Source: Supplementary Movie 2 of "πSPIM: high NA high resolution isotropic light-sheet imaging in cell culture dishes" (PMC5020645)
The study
The authors build a light-sheet microscope whose sheet enters at an oblique angle through an oil immersion lens below the sample, while a second, tilted water-dipping lens collects the light. They test it on beads and on living cells on a cover slip.

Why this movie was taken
It is the long recording of clathrin mediated endocytosis in a whole yeast cell. The cell is stuck to a ConA-coated cover slip and carries two tagged endocytic proteins, Sla1-EGFP (shown green) and Abp1-mCherry (shown red; Abp1 marks actin dependent events). No drug or mutation is mentioned. Each frame appears to be a maximum intensity projection of a z-stack (planes 500 nm apart), so the near and far sides of the cell overlap. Stacks are 435 ms apart for about 7 min; the clock runs from 0 to 434.13 s. Time-lapse stacks were bleach corrected by histogram matching, so brightness and background are adjusted over time. Scale bar 2 µm. Single panel.

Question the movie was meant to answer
Where in the cell do the two proteins appear, how long do their signals last, and how do they relate to each other in space and time?

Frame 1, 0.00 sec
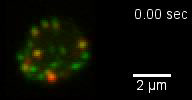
This budding yeast cell is taking up plasma membrane by clathrin-mediated endocytosis at many small cortical sites at once. In earlier work on yeast, Sla1 joins the clathrin coat as an adaptor that binds cargo and helps control Las17, the activator of Arp2/3. It accumulates for tens of seconds before branched actin assembles. Actin then pulls the membrane inward against high turgor pressure. Abp1 binds this network and typically lasts about 10-15 s, while Sla1 leaves as the vesicle pinches off and the Abp1-bearing actin moves inward. The movie will test that order and timing across the whole cell.

The cell already holds sites of different composition. Several carry Sla1 alone, as expected for coats awaiting actin; several carry both proteins, as expected during invagination; and one bright site at the cell edge is dominated by Abp1, probably late in its cycle. This mixture suggests that sites fire independently, though one frame cannot show their order. Most patches trace the cell outline, fitting a cortical location. Those that seem internal probably lie on the near or far surface, flattened inward by projection, which could also make separate sites appear to share both proteins. No bud is evident, so polarity toward one cannot be judged.

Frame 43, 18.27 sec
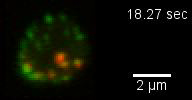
The cell now shows the expected order at individual sites: the Sla1 coat comes first, Abp1-marked actin joins it, and Sla1 leaves before Abp1. A site on the right flank that held both proteins became Abp1-dominated within about 3.5 s and had faded by 12 s. Its neighbour carried Sla1 alone at the start, gained Abp1 at about 6-9 s, was mostly Abp1 at 12 s and was gone by about 16 s. That gives Abp1 roughly 6-10 s there. In the cell's lower half, a patch rich in Sla1 at 12 s held both proteins at 16 s and is now mainly Abp1, although overlapping sites could contribute.

Losing Sla1 while actin persists fits coat disassembly around scission. The flank sites barely moved, but at the upper left fading Abp1 drifted about 0.6 µm inward between 4 and 7 s, possibly actin on released vesicles. Neighbouring sites fire seconds apart, supporting local timing. The upper cortex has finished its actin-bearing events and now carries dim, Sla1-only patches, probably new coats, while Abp1 is confined to the lower half, perhaps by chance.

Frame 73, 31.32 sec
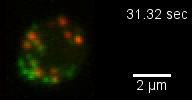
The Sla1-only patches on the upper cortex have proved to be competent coats: one after another they recruited Abp1-marked actin and then lost Sla1. The topmost patch gained Abp1 by about 22.6 s, was mainly Abp1 by 27 s and had almost vanished by 29.6 s, giving Abp1 roughly 7 s there. Its neighbour and two sites on the upper right followed at about 24 s and are now Abp1-dominated, while an upper-left patch kept Sla1 alone until about 27 s before switching. Probably each coat activates Las17 and Arp2/3 on its own schedule, so the earlier restriction of Abp1 to the lower half was temporary.

The bright Abp1 signal in the lower half shifted sideways before fading by 27 s, best explained by an adjacent, Sla1-bearing site firing second rather than by one vesicle travelling. At lower left, Abp1 peaked near 27 s and declined, yet abundant Sla1 remains, so that crowded cortex probably holds other coats still maturing.

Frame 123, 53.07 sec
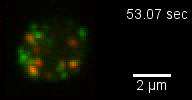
The cell keeps replacing spent endocytic sites with new coats, and the Sla1 stage is clearly longer and more variable than the actin stage. The Abp1 patches on the upper right had nearly gone by about 35 s. Dim Sla1 coats were there by 38 s, and one gained Abp1 by about 50 s and is now mainly Abp1. By contrast, an upper-left coat has held Sla1 without clear Abp1 from about 38 s until now, at least 15 s. A coat on the right flank has also brightened without Abp1.

The Sla1-rich lower-left cortex did hold maturing coats, as suspected: Abp1 joined from about 35 s and sites there fired in succession. Its persistent Abp1 is best read as overlapping short events. Lower-right coats followed from about 38 s.

Activity has favoured the left and lower cortex, possibly reflecting polarity toward a future bud site, though projection could exaggerate the crowding.

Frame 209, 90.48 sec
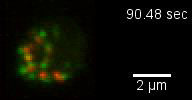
The cell is concentrating endocytosis on its left and lower cortex, because right-side coats complete their cycles without being replaced. The right-flank Sla1 coat gained Abp1 by about 56 s and was gone by 66 s. Beside it, Sla1 assembled from about 58 s, acquired Abp1 at about 69 s and vanished by 84 s. Its roughly 14 s of Abp1 and elongated coat suggest two adjacent sites firing in turn. A third coat, near the top, held Sla1 alone for about 20 s, from 55 to 76 s, before Abp1 joined; only faint Abp1 remained at 84 s. The long-lived upper-left coat fired too, carrying Abp1 by about 55 s.

On the left, Sla1 coats have since about 78 s formed an arc that, with the edge sites, now encloses a patch-poor area. Sites around this loop remain at mixed stages, so they still fire independently. In other yeast work, Cdc42 polarity gathers endocytic sites around the bud site, so this strengthens the polarity reading, though no bud is visible and overlapping cell surfaces could contribute to the loop.

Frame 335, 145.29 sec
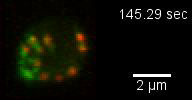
The cell soon resumed endocytosis on its right side, although the left stayed busier. A lower-right coat that appeared at about 95 s gained Abp1 by 101 s and was gone by 110 s. A right-flank coat assembled from about 106 s, stayed Sla1-only for some 20 s, carried only weak Abp1 at about 127 s and was gone by 133 s. On the upper right, Sla1 was faint at 117 s, one coat gained Abp1 at about 136 s, and the sites there are now Abp1-rich, giving a Sla1-only stage of nearly 20 s. Lower-right coats switched within about 9 s, again showing that actin onset is timed locally.

The left cortex stayed the busiest throughout, with fresh Sla1 beside Abp1-bearing sites, so the bias is persistent but partial. Its loop was not a stable structure: the inner arc gained Abp1, emptied by 118 s to leave an edge crescent, and has now partly refilled. That fits repeated coat assembly within a favoured zone, possibly polarised, but still gives no sign of a bud.

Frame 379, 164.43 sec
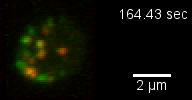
An isolated coat in the middle of the projected cell, so probably on its near or far face, gives the cleanest single cycle so far. Sla1 was faint there at 151 s and brightened through 158 s. Abp1 had joined by 162 s and now dominates, so the Sla1-only stage lasted roughly 7-10 s, shorter than at several earlier sites. The site stayed in place, fitting local actin assembly on an existing coat, and most of the handover took about 6 s.

On the left, two adjacent inner coats switched independently: the lower gained Abp1 by 162 s, the upper only by now. The Sla1-rich lower-left cortex has carried Abp1 since about 151 s, probably through overlapping events, while fresh Sla1 lines the edge beside it.

The right-side and bottom Abp1 patches faded by about 151-155 s. The right edge has gained no clear replacements, so endocytosis is again biased leftward, and the right side seems to fire in intermittent rounds.

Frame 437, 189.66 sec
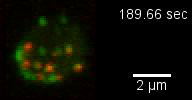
The cell has shifted its endocytic activity. The upper-left sites completed their cycles and largely cleared by about 181 s, while new coats restarted the right side, fitting its intermittent rounds. A right-edge Sla1 coat appeared by 177 s and still lacked Abp1 at 185 s, but now carries both proteins; a mid-right coat gained Abp1 over the same last few seconds.

The isolated central site kept only faint Abp1 at 169 s and had vanished by 172 s, giving actin roughly 7-10 s there. At the top, Sla1 stayed alone from about 164 to 178 s before Abp1 joined. Abp1 then shifted inward as it faded, by roughly 0.3 µm at 186 s, as expected if actin carries the vesicle inward, while Sla1 returned at the cortex. Abp1 also sits just inside the left Sla1 crescent, but overlapping sites could produce that arrangement.

This crescent persists as its sites fire, so coat assembly there probably keeps pace with loss. A brightening upper coat has held Sla1 alone for about 15 s.

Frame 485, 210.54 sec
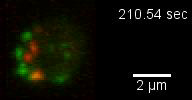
The cell has again lost most of its right-side and upper endocytic sites while its left and lower cortex keeps firing. The bright upper coat, Sla1-only for about 15 s, gained Abp1 at about 191 s, was almost purely Abp1 by 197 s and had gone from that spot by 200 s. Its dimmer neighbour switched at the same time, so apparent Sla1 level did not simply set actin onset. As this neighbour lost Sla1, its Abp1 moved about 0.6 µm along and beneath the cortex between 197 and 200 s, where no Sla1 had preceded it, so it was probably an internalised vesicle. A second inward Abp1 patch was a separate site, with its own Sla1 from about 194 s.

The central coat stayed mainly Sla1 until about 197 s, gained clear Abp1 by 200 s and was gone by 207 s. Right-edge sites finished by 200 s, and only dim Sla1 has returned there.

Along the bottom, Abp1 shifted leftward from about 200 s, probably as adjacent coats fired in turn. The left crescent now resolves into separate Sla1 coats, one Sla1-only for about 7 s, with Abp1 patches just inside. This suggests clustered independent sites, although it could also reflect inward actin movement or projection.

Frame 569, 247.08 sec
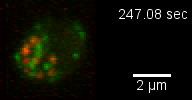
The cell has packed new endocytic sites into its left half. The crescent's edge coats recruited their own Abp1 at about 212-214 s, while the neighbouring inward patches were still fading, so those patches probably belonged to sites that had fired earlier. At the upper left, a second Sla1 coat persisted just outside the first site's Abp1 at 215-219 s. It remained Sla1-only once that actin was gone at 221 s, then gained its own Abp1 at about 230 s. These were therefore two closely spaced coats overlapping in time, rather than a new coat assembled after the first had finished.

Inward of the edge, a Sla1 arc appeared faintly at 233-235 s and strengthened by 241 s; only its lower part now clearly mixes with Abp1. A coat nearer the cell centre was Sla1-only from about 230 to 244 s and is now Abp1-rich. The arc echoes the one near 90 s, strengthening the case for polarity, still without a bud.

On the right, two weak-Sla1 sites carried Abp1 at 217-223 s, then cleared by 229 s. After a quiet spell, new Sla1-only coats have appeared there.

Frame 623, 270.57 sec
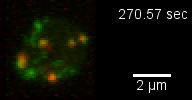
The cell has spent its crowded inner-left coats, and its active sites are now spread more evenly around the cortex. The Sla1 arc gained Abp1 by 251 s, was strongly Abp1-rich at 255 s and broke up by 259-263 s, as the arc near 90 s did. The left half still holds more patches, roughly seven Sla1 sites to five, so the bias has weakened without disappearing, even though the arc itself is transient.

Sla1-only time again varies widely. A coat just inward of the arc was Sla1-only at 259 s, Abp1-rich by 263 s and nearly pure Abp1 at 266 s; only a faint remnant remains. Its upper neighbour held Sla1 alone from about 255 to 263 s, while the left-edge coat waited at least 12 s before clear Abp1 at 264 s. A topmost-left coat has strengthened over about 23 s, still without Abp1, probably before actin is triggered.

On the right, the new coats proved competent: the mid-right one carried Abp1 by 255 s and had gone by 266 s. The upper-right pair seems to have fired in turn.

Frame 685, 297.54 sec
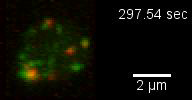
The cell fired a cluster of neighbouring sites, then cleared its central cortex. Dim inner-left and lower-central coats, mostly Sla1-only until about 275 s, recruited Abp1 by 280-284 s; their actin faded by 289-293 s. Weak Sla1 therefore did not prevent actin assembly. Actin onsets across the whole cell did not become more frequent at this time, so the near-synchrony of these sites is probably chance.

The topmost-left coat was indeed waiting for actin: Abp1 joined by 275 s, dominated by 280 s and, once Sla1 had gone, lay about 0.3 µm inward at 283-284 s, as expected of an internalised vesicle. Its lower neighbours followed about 5 s later and kept Abp1 there until about 293 s, apparently as at least two adjacent sites firing in turn.

On the right, order of appearance did not set order of firing. An edge coat was Sla1-only from about 276 to 296 s and has just gained Abp1, whereas a mid-right coat that appeared at about 280 s gained it by 291 s and is now Abp1-rich. The lower-left cortex, reloaded with Sla1 at 284-289 s, is firing again, so it remains the most reliably reused zone.

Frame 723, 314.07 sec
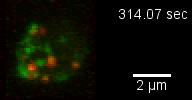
The cell has again loaded its left half with Sla1 coats while its upper right spends its sites. The right-edge site kept Abp1 until about 308 s, roughly 10 s of actin. By 311 s the other upper-right sites had fired and cleared, leaving only dim Sla1.

The lower-right spot fired twice. Its Sla1-only coat gained Abp1 by 300 s; at 308 s mainly Sla1 remained, and Abp1 had returned by 311 s. A second coat probably assembled there while the first was finishing. At the top, a Sla1 coat also followed an Abp1 event and became Abp1-rich by 308 s; its fading actin now lies about 0.3 µm inward, as expected for internalisation.

By contrast, an inner lower-left coat has held Sla1 without clear Abp1 for about 16 s while neighbours fired around it, so active actin nearby does not trigger a coat.

Left-side Sla1 again rings a patch-poor area, as near 90 and 241 s. That recurrence favours a polarised zone, though projection remains possible and no bud has appeared.

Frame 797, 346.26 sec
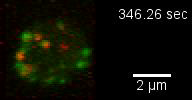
The cell has fired the inner coats of its left-side ring, so that ring has dissolved like its predecessors, and patches now outline more of the whole cortex. The inner lower-left coat was competent after all: Abp1 joined by about 325 s, and only traces remained at 331 s. Its Sla1-only stage therefore exceeded 20 s. A coat seen about 0.3 µm away from 333 s carried Abp1 by 341 s. Its Abp1 then left the coat, without Sla1, and has travelled about 1 µm in under 4 s, fitting a released vesicle moving through the cell. Elsewhere, yeast vesicles move along actin cables just after internalisation (PMC4775215), though no cable is marked here.

A bottom-left site gave a clean cycle: Sla1 alone at 331 s, both proteins at 336 s, Abp1 alone at 341 s, now gone. Abp1 lasted about 16 s at its neighbour along the bottom, either from longer-lived actin or overlapping events.

At the right edge, a coat has strengthened since about 322 s without clear Abp1, joined about 15 s later by another below it. At upper left, the topmost coat fired at 339-343 s and its Abp1 has since moved about 0.5 µm inward; a second inward patch there still carries its own Sla1, so it is a separate site.

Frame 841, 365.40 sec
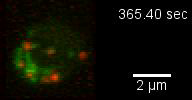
The cell has fired most of its upper and right-side coats without replacing them, while reloading Sla1 along the left and lower cortex, its most reused zone. The upper right-edge coat, Sla1-only for nearly 30 s, gained Abp1 by 351-353 s; its lower neighbour followed at about 356 s although its coat was younger. A third coat between them was Sla1-rich at 358 s, gained Abp1 by 362 s and is now almost purely Abp1, so adjacent sites kept separate schedules.

At upper left, the topmost site's travelling Abp1 disappeared by 349 s, and the separate inward site faded where it stood by 350 s. The Sla1-rich edge coat gained strong Abp1 only at about 353 s, so neither patch had come from it. The coat below it then switched by 362 s.

A dim central coat held Sla1 alone from 353 to 362 s and now carries Abp1, again showing that weak Sla1 suffices. At lower left, parallel Sla1 bands have formed with Abp1 at only some points, consistent with another cluster of independently timed coats.

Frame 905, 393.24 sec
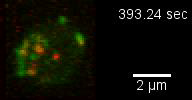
The cell has spent the coats along its lower cortex and shifted assembly to the upper left, top and upper right. The parallel lower-left Sla1 bands proved competent: they recruited Abp1 at successive points from about 371 to 385 s, then broke up, leaving mainly an edge strip of Sla1. The inner upper-left sites, dim and mostly Sla1 at 388 s, now carry Abp1.

A coat in the lower centre gave another clean cycle: faint Sla1 from about 376 s, brighter at 385 s, both proteins at 388 s and almost pure Abp1 now. Actin onset and Sla1 loss therefore took under 9 s. Its Abp1 stayed over the coat until about 391 s and has since shifted by about 0.3 µm, probably with a vesicle leaving the coat. The earlier central site lost its actin by 374 s.

A dim mid-right coat waited about 14 s before gaining Abp1 by 378 s, and was gone by 385 s. The upper-right coat, visible since about 375 s, is only now acquiring Abp1 at one end, perhaps because two sites overlap, while the top coat still awaits clear actin.

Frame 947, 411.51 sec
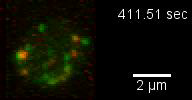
The cell has emptied its inner-left cortex and moved new coat assembly to the lower and right cortex, so left and right now hold nearly equal numbers of coats. The waiting top coat gave a clear sign of internalisation: Abp1 joined its Sla1 by 397 s and dominated by 399 s. By 402 s it was pure Abp1, displaced mostly inward by roughly 0.5 µm, and it was nearly gone by 405 s. No Sla1 preceded it at the new spot, which favours a vesicle carried by actin over a second site.

An inner-left coat, Sla1-only until 397 s, gained Abp1 by 399 s and kept it for roughly 10 s. The lower-centre actin had cleared by 397 s, within about 9 s. The elongated upper-right coat was indeed two sites: its lower end fired first, its upper end only from 405 s, and a new Sla1 coat now sits outside them. Along the bottom, Sla1 built into an arc over about 10 s, and Abp1 is only now mixing in toward the lower right.

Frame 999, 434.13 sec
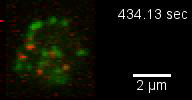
The cell ends the recording as it began, with coats assembling, gaining actin and disassembling on separate schedules. It has also filled its lower-central area since about 410 s with many dim Sla1 patches, around five at a time where about two was usual, mixed with brief Abp1. Some may be noise, which is strongest now, but the clear upper right argues for real coats, probably on a facing surface.

The upper-left coat dim at 411 s stayed without clear Abp1 until about 428 s, carried both proteins at 430 s and is now mainly Abp1. The top coat switched sooner: Abp1 had joined by 414-416 s, dominated at 419 s and was gone by 423 s. At the right edge, Sla1 persisted until Abp1 joined by 423 s; Abp1 dominated at 426 s and disappeared by 430 s. A new Sla1 coat appeared there from 427 s, but about 0.6 µm away, so it is a neighbour rather than a reused spot. Along the bottom, Abp1 shifted leftward as the Sla1 arc was spent, best read as neighbouring coats firing in turn.

Sla1-only coats now line the top; one has waited about 15 s. The whole record supports Sla1 first, with variable waiting, then a shorter Abp1 phase as Sla1 leaves. Whether the left bias reflects polarity remains unresolved, since no bud appeared.

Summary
This yeast cell internalises plasma membrane at many small cortical sites, each running its own cycle. At each site, a Sla1-bearing clathrin coat assembles first. Abp1-marked actin then joins, and Sla1 is lost before the actin. From other yeast work, the coat activates Las17 and Arp2/3, and branched actin pulls the membrane inward against turgor until the vesicle pinches off.

At 0 s the cell already held sites at mixed stages, and it repeated the cycle throughout. The central site at 151-172 s showed the sequence cleanly, as did the bottom-left site at 331-346 s. After Sla1 left, some Abp1 patches travelled 0.3-1 µm within seconds (197-200, 283, 343-347 and 399-402 s), probably on released vesicles.

The left half hosted about twice as many actin events as the right (roughly 200 to 105), at similar brightness. It formed transient rings near 90, 241-247 and 314 s. Actin onsets continued at a steady rate, about 3-4 detected per 5 s, without run-down.

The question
Order and timing are clear: Sla1 precedes Abp1, they overlap for a few seconds, and Sla1 leaves first (151-172, 331-346 and 376-395 s). At isolated sites Sla1 waited alone for about 6-30 s, typically near 15 s. Abp1 usually lasted 8-12 s, longer where sites may overlap. Elsewhere, Sla1 lasts about 36 s in total and Abp1 about 13 s (PMC4775215). Dim signal shortens the values here, and noise is higher late.

Patches mostly trace the cortex. Along the cell outline, coats stayed still while Sla1-only, and Abp1 ended on average about 0.16 µm further in, so inward movement is general. Projection still hides depth, so apparent co-localisation can be two sites.

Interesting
First, waiting time before actin varied widely, and coats ignored firing neighbours (298-314 s); dim coats also fired (275-284 s). In other work Sla1 lifetimes are fairly regular, varying by about 20% (PMC11451990), so projection and faint early coats may exaggerate the spread. Actin onset elsewhere follows a threshold of Las17 and Vrp1 (PMC5559269), which could explain why Sla1 level predicts it poorly. Moderate confidence. Test: track sites in 3D with Las17.

Second, some spots fired twice within seconds (lower right, 300-311 s). Across the movie, however, new coats did not start near just-finished sites more often than expected by chance within the favoured zones. Spot memory is therefore unsupported. Test: compare 3D positions with randomised sites, and image Ede1.

Third, the left bias lasted nearly the whole movie, fading to near parity only at the start and end, though the rings dissolved and no bud appeared. It might mark a future bud site, an old division site, or simply cell orientation. Low confidence. Test: view unprojected stacks with markers for Cdc42 activity, septins and bud scars, and follow cells until budding.

